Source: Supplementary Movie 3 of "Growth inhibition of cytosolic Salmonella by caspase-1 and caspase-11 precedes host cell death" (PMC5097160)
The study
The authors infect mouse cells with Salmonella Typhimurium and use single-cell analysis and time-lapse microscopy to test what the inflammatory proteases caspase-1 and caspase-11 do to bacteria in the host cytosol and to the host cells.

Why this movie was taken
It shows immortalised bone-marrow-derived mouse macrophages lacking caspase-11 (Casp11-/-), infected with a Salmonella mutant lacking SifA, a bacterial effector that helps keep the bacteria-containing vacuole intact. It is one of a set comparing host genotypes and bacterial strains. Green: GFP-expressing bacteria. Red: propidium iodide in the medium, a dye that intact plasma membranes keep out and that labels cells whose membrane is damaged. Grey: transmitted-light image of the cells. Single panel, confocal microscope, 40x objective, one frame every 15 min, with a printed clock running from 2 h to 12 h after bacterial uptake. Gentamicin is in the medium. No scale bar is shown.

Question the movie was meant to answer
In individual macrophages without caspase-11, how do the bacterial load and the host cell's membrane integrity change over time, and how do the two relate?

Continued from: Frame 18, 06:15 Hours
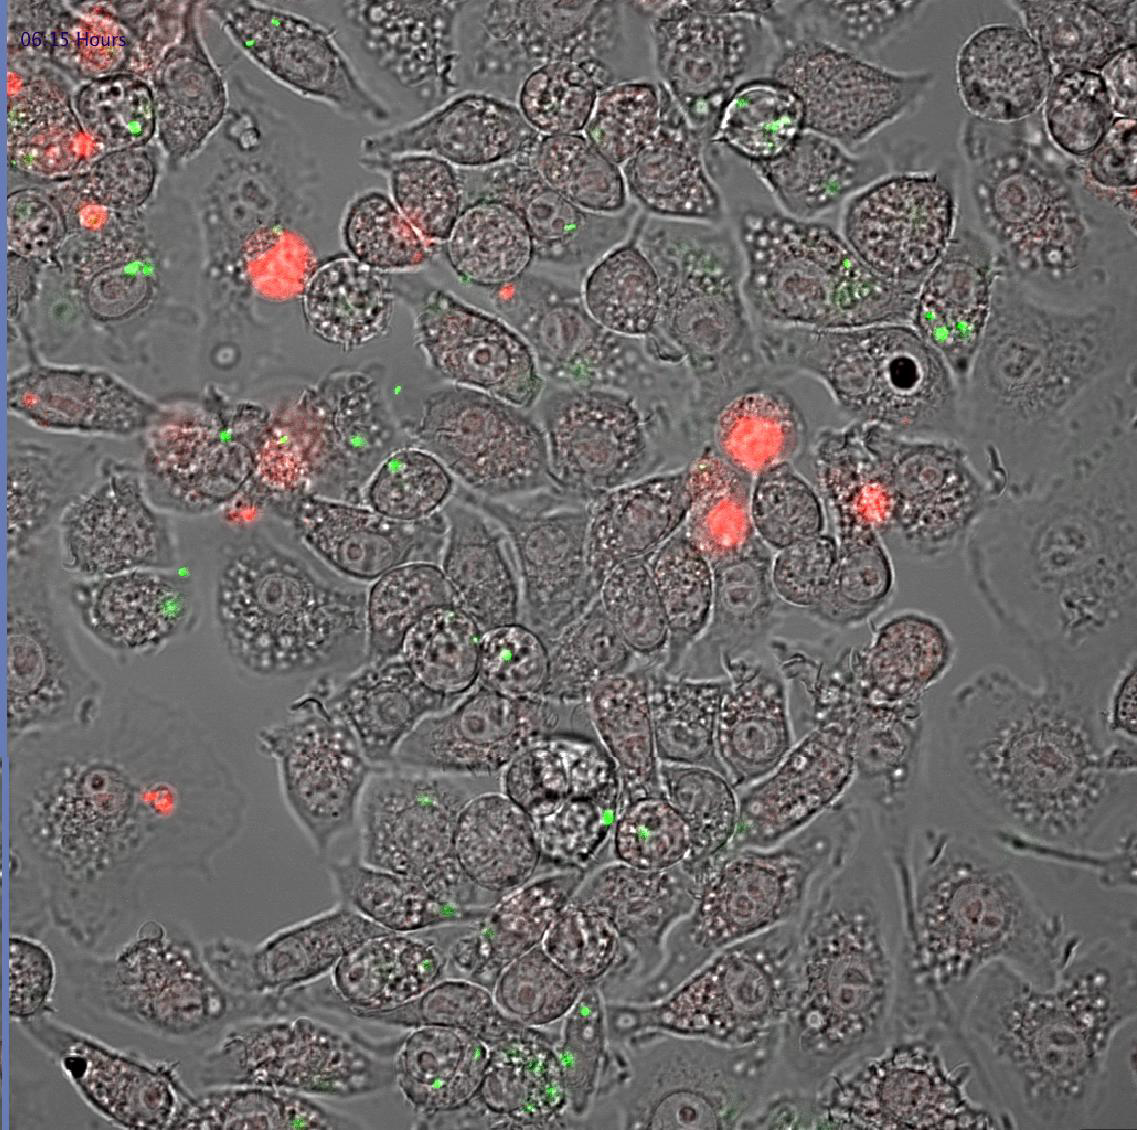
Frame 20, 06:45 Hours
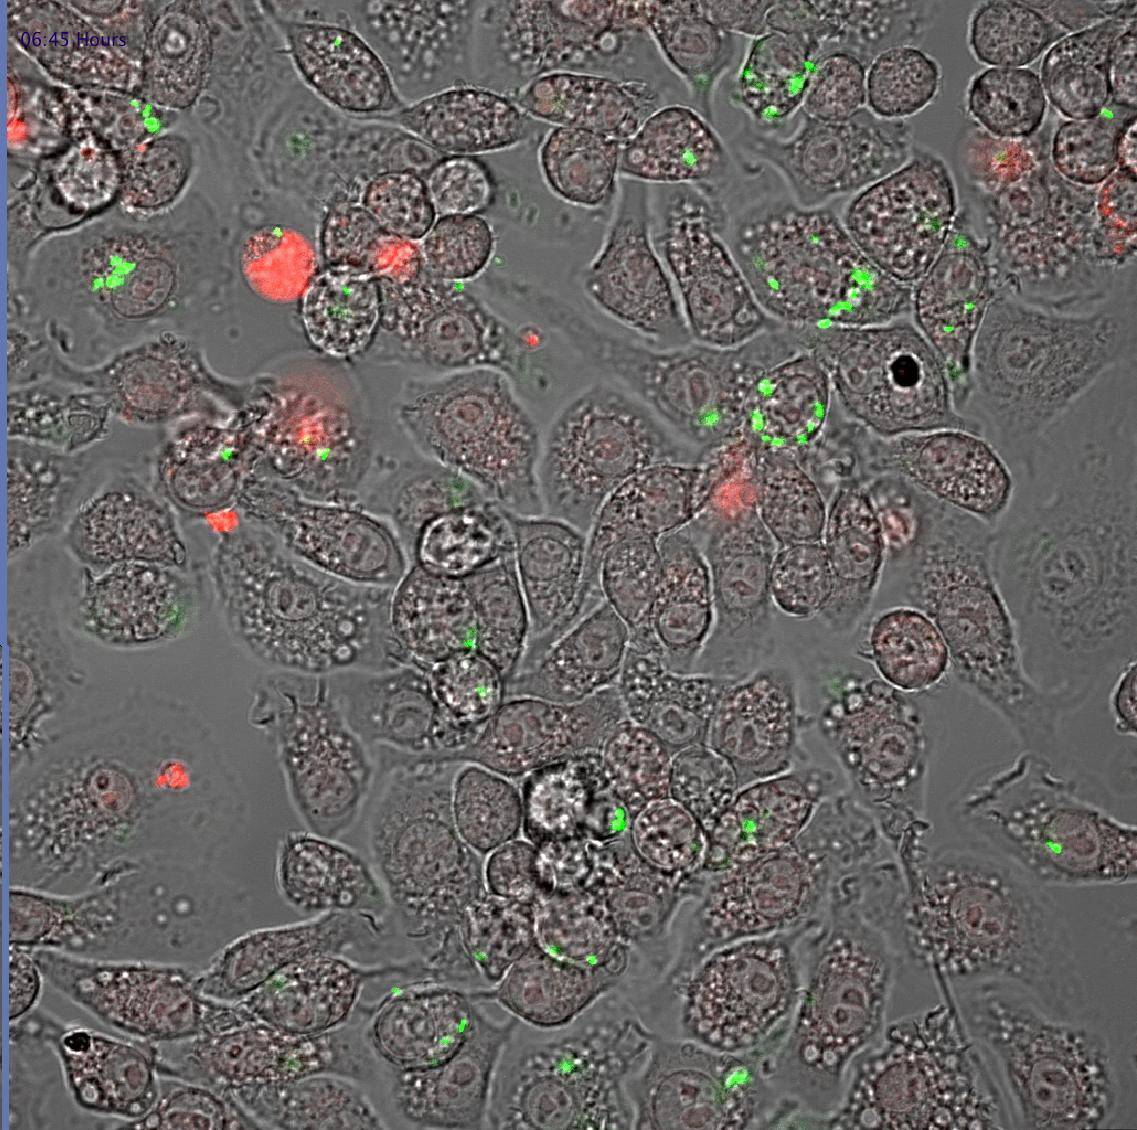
Bacteria now appear to be multiplying in a few macrophages whose plasma membranes remain intact. In the spread host left of the large corpse, a short pair of GFP spots becomes a clustered group beside the nucleus over 30 minutes. That nucleus stays recognisable and free of propidium iodide, so focus alone is a weaker explanation. GFP also expands in the large host at upper right and in the rounded host near the upper edge, both dye-negative. Cytosolic growth after vacuole rupture is plausible for a sifA mutant, but location is not shown. Most hosts still carry few bacteria, and the lower-edge candidate does not sustain its apparent gain.

Beside the central corpses, a dye-negative macrophage now has many GFP spots around its periphery, so the GFP-rich cell of uncertain fate probably survived. The swollen dye-filled body there disappears by 06:30, through detachment, clearance or focus. Diffuse dye near the upper right could be new permeabilisation or overlying remains.

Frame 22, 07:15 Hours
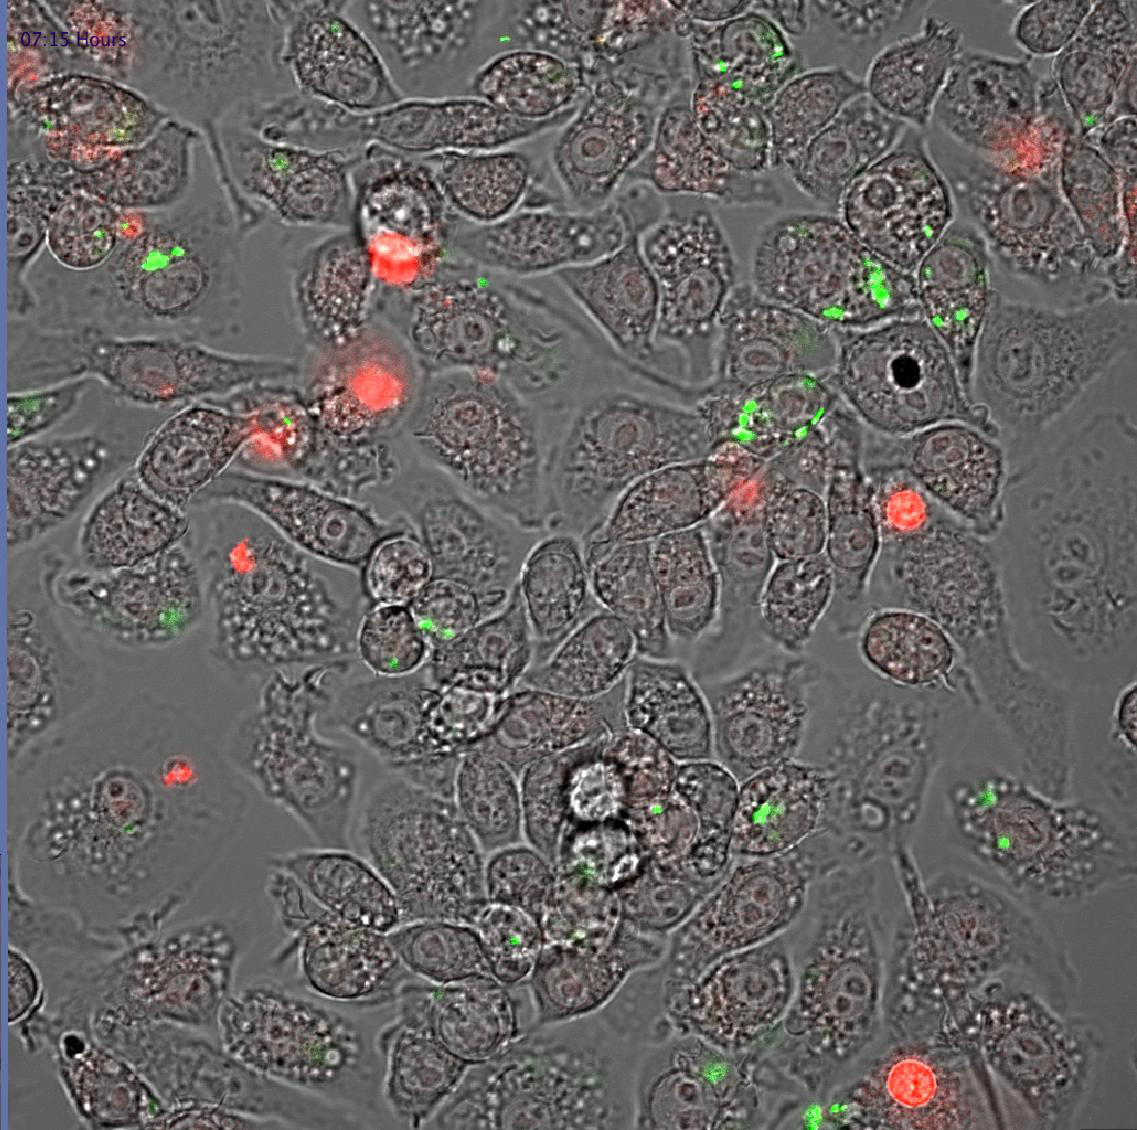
A macrophage near the lower right edge loses its membrane barrier between 06:45 and 07:00, again in a cell visible alive beforehand, as at 05:45. It was spread and granular, with no nuclear staining; then propidium iodide fills a rounded nucleus, faintly marks its cell body and outlines a swollen bubble of membrane beside it. The nucleus stays round and whole at 07:15, which fits pyroptotic permeabilisation better than apoptotic fragmentation. Without caspase-11, caspase-1 is the likely driver, but this is not tested here. The cell showed no clear GFP beforehand. Spots later near its edge may belong to a neighbour, so heavy load did not precede lysis.

The heavily loaded hosts instead stay dye-negative. The macrophage with peripheral bacteria respreads, and the left host and the large upper-right host keep their clusters without sustained further growth.

The small body right of the centre is the compacted remnant of the cell permeabilised at 05:45. It brightens again at the same place, so this is a change of focus, not a new death.

At the upper left, corpses shift among moving macrophages; their identities cannot be followed securely, so new staining there cannot be counted as new deaths.

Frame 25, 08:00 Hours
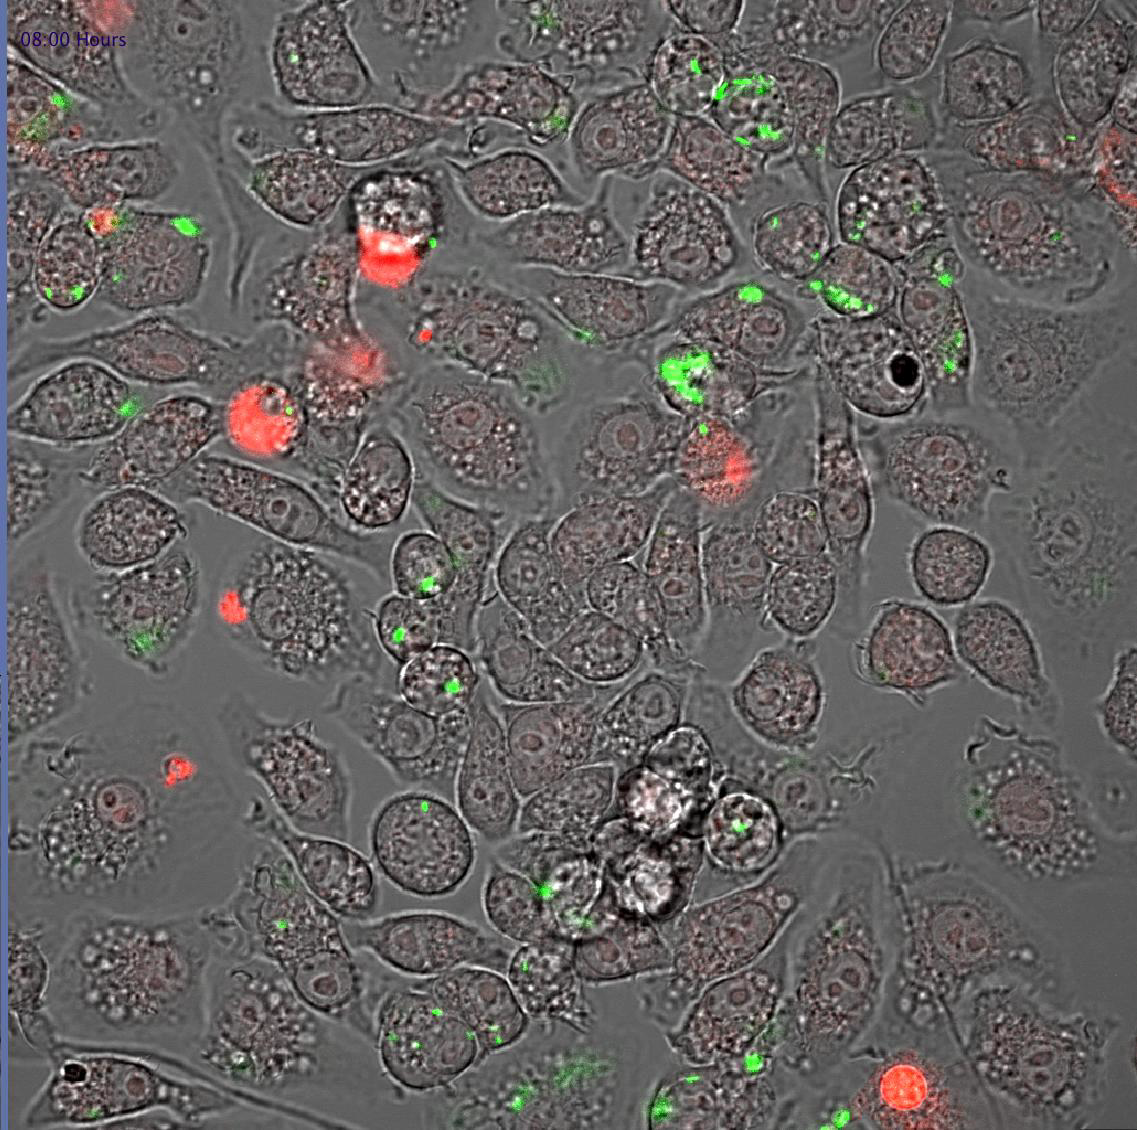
Bacteria keep accumulating in a few hosts whose membranes hold, while host division redistributes some of that load. The large upper-right macrophage rounds up by 07:45 with its bacteria along one edge; by 08:00 two smaller cells replace it, one with most of the GFP and the other with little. This is probably mitosis with unequal inheritance, so a fall in one cell's load need not mean bacterial killing. The host near the upper edge now shows more GFP patches, which supports replication. In the macrophage beside the central corpses, peripheral spots gather into one bright mass as the cell rounds, so growth and crowding cannot be separated. All these cells exclude propidium iodide.

I see no secure new lysis. The stained body beside that bright host broadens, but older remains lay there already. The left-centre corpse appears as a dye-filled ball, its GFP spot still not expanding. The compact remnant of the cell permeabilised at 05:45 fades by 07:45 and is gone by 08:00, about two hours after lysis, consistent with clearance by neighbours although loss of focus is possible. The nucleus permeabilised at 07:00, by contrast, remains round and whole.

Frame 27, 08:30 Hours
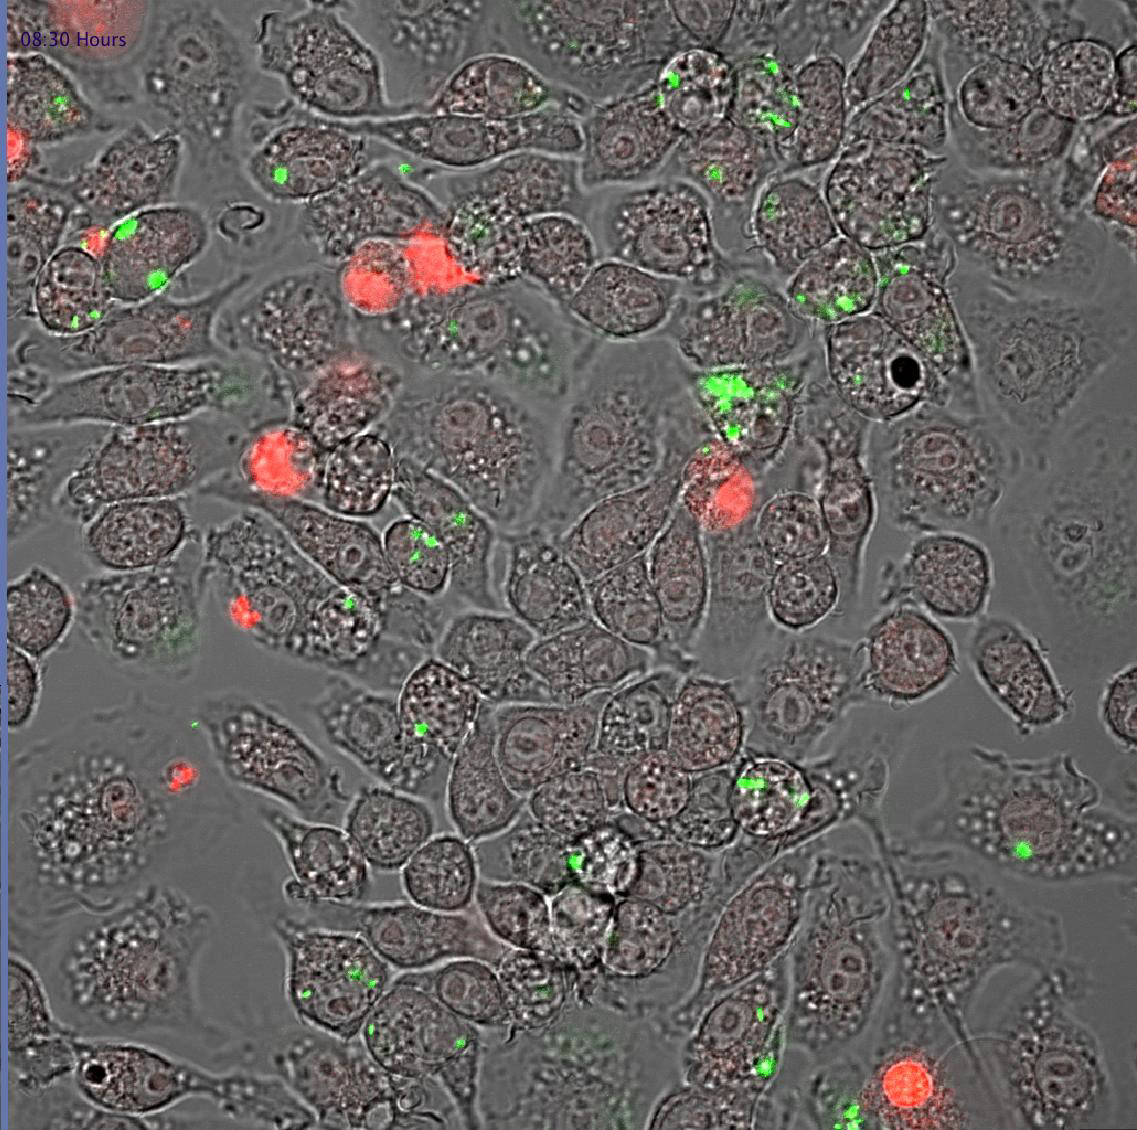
The heavily infected hosts keep surviving, and I see no secure new membrane failure. Beside the central corpses, the macrophage keeps its dense bacterial mass and excludes propidium iodide. An upper-left host goes from one GFP patch through dimmer signal to two bright ones while it rounds, so growth cannot be separated from focus.

In the upper-left group, a rounded, refractile, dye-negative macrophage sits on a stained corpse at 08:00 and 08:15. By 08:30 it no longer looks refractile, and a flatter, granular cell with faint GFP and no nuclear staining lies against the corpse, probably the same cell. A second stained ball appears on the other side of that corpse. It has the granular cap of the large corpse seen there earlier, so an old body returning to focus explains it better than the death of the rounded cell. Refractile rounding again does not mark lysis.

The large round macrophage left of the refractile cluster becomes two by 08:15, probably by mitosis. Neither daughter shows its GFP spot at 08:30, though it may lie out of plane. Most cells in the refractile cluster settle without staining. The nucleus permeabilised at 07:00 remains whole.

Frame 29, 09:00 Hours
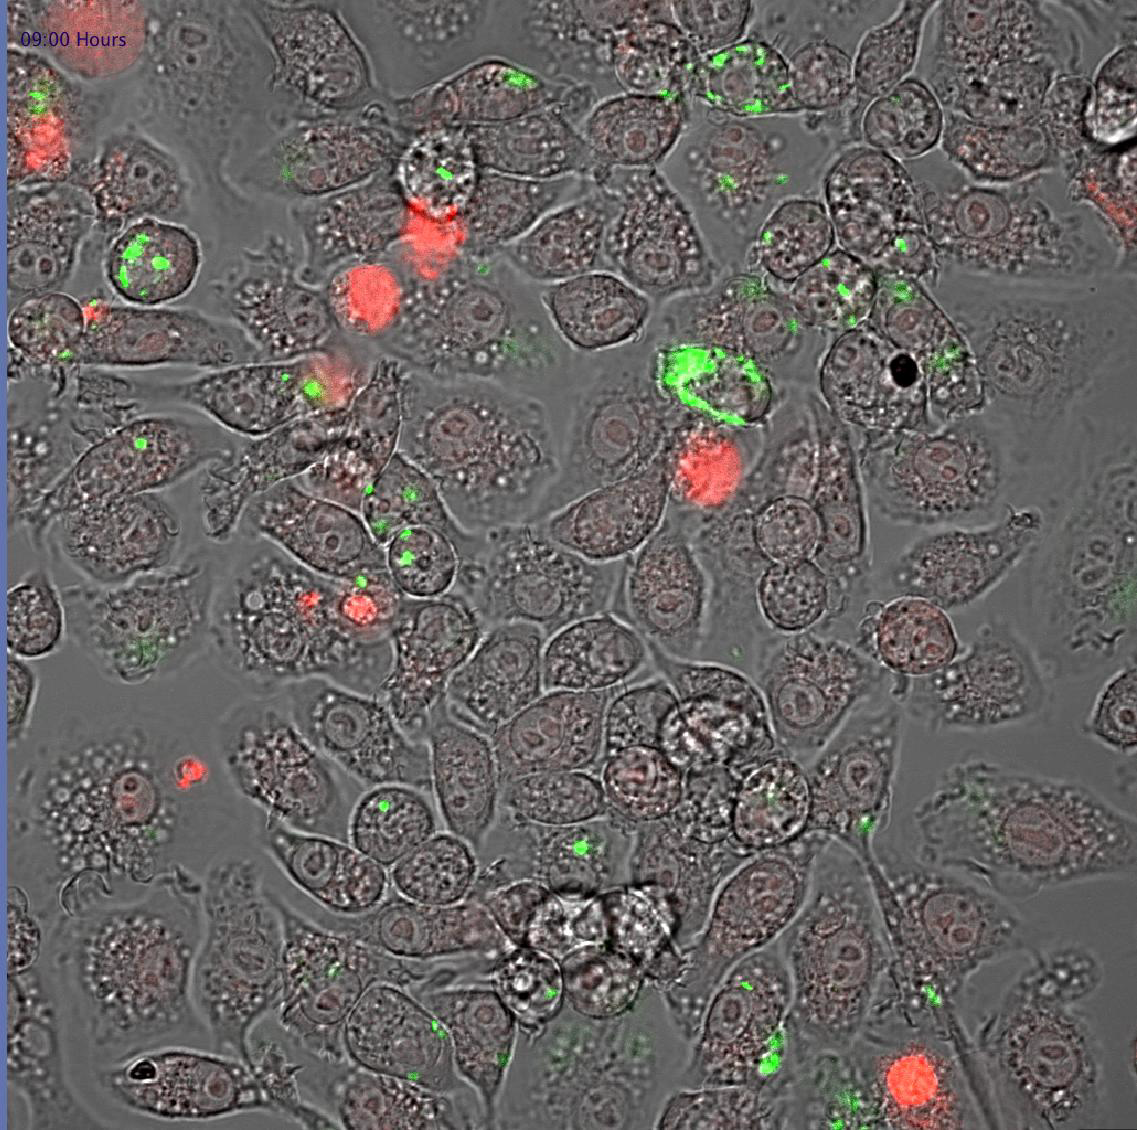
Bacterial growth is now most obvious in hosts that keep their membranes closed. Beside the central corpses, the dense bacterial mass spreads along the macrophage's periphery, until by 09:00 a thick crescent and rim of GFP surround much of the cell interior. The mass roughly doubles in area in 30 minutes, mostly by 08:45, while propidium iodide stays out, so replication is a better explanation than the crowding I could not exclude earlier. Spread around the cell fits cytosolic growth, but vacuole rupture is not shown. The upper-edge host also gains peripheral bacteria without staining.

A lightly infected macrophage fails instead. At lower left, a rounded, dye-negative cell with one GFP spot turns refractile and smaller by 08:45; by 09:00 a compact stained nucleus with a faint dyed body lies in its place, the spot beside it. This is probably lysis at low load, here after contraction rather than swelling.

The left-centre corpse is displaced and loses its bright signal as macrophages move across it, so it may simply lie out of focus. The refractile macrophage in the upper-left group is back on its corpse by 08:45, still dye-negative and later showing GFP, so it did not lyse at 08:30.

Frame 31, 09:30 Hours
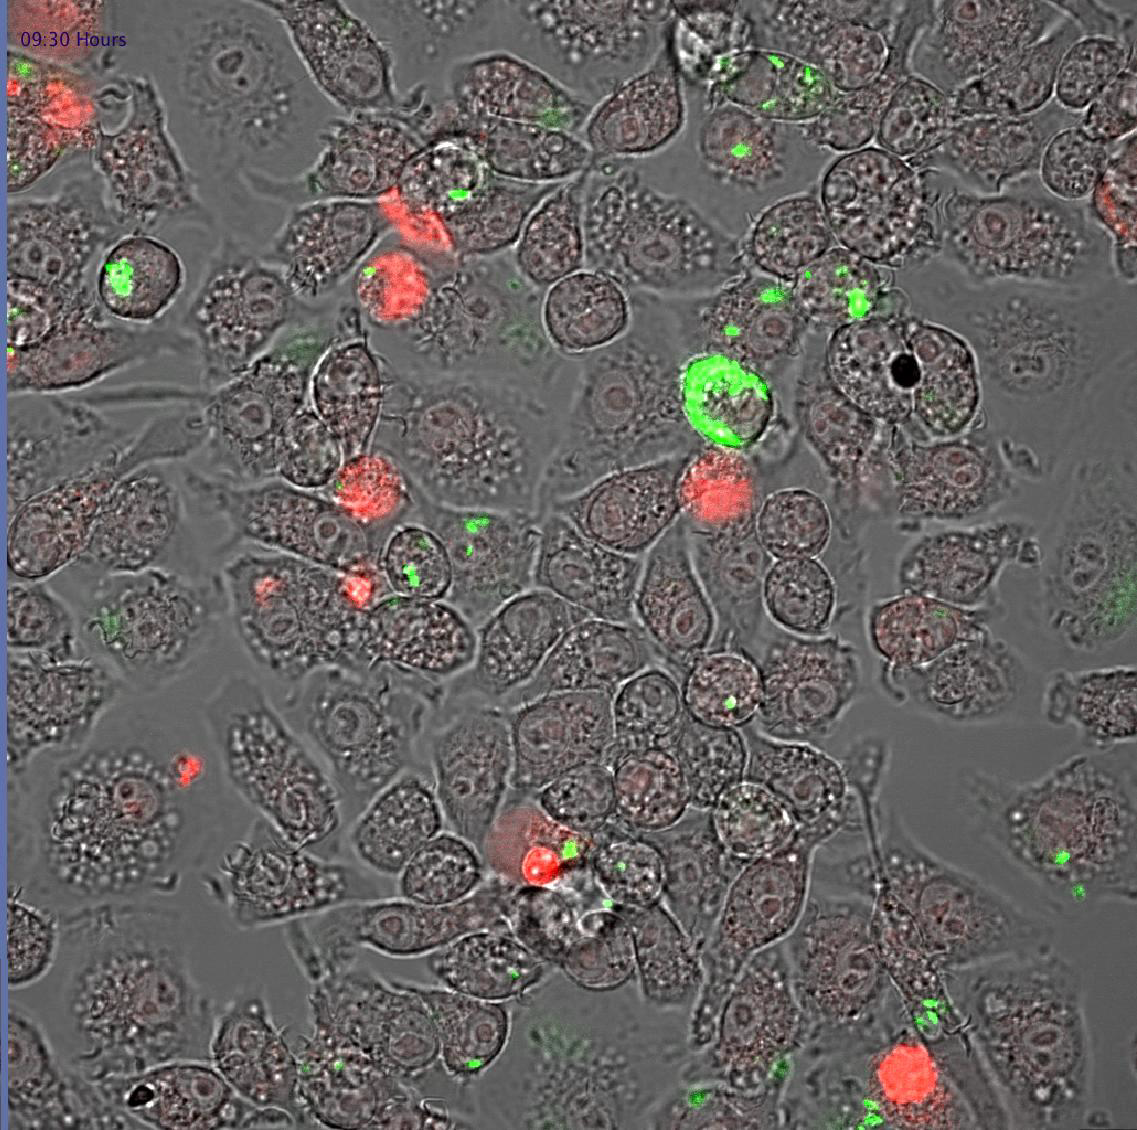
Another lightly infected macrophage loses its membrane barrier, in a clear pyroptosis-like form. Beside the lower refractile cluster, a spread macrophage with one GFP spot is still dye-free at 09:15. By 09:30 it has a round, whole, brightly stained nucleus, dye in its granular cytoplasm and a smooth, faintly stained bubble of membrane swelling from one side, with the GFP spot still at its edge. Swelling around an intact nucleus within 15 minutes fits membrane pores; caspase-1 could have opened them through gasdermin D, but neither is reported here. One small bacterial cluster was enough, or the bacteria were incidental.

The most heavily infected host moves the other way. It rounds up as its bacterial crescent thickens into a nearly continuous band, yet it admits no dye. A macrophage in the upper-right group also gains GFP while staying intact. In the rounded upper-left host, patches merge into one mass, and the upper-edge host shows fewer, so neither supports further growth.

The stained remnant of the cell that failed near 09:00 shrinks among its neighbours. The left-centre corpse is bright again close to its earlier site, showing that it had only left focus.

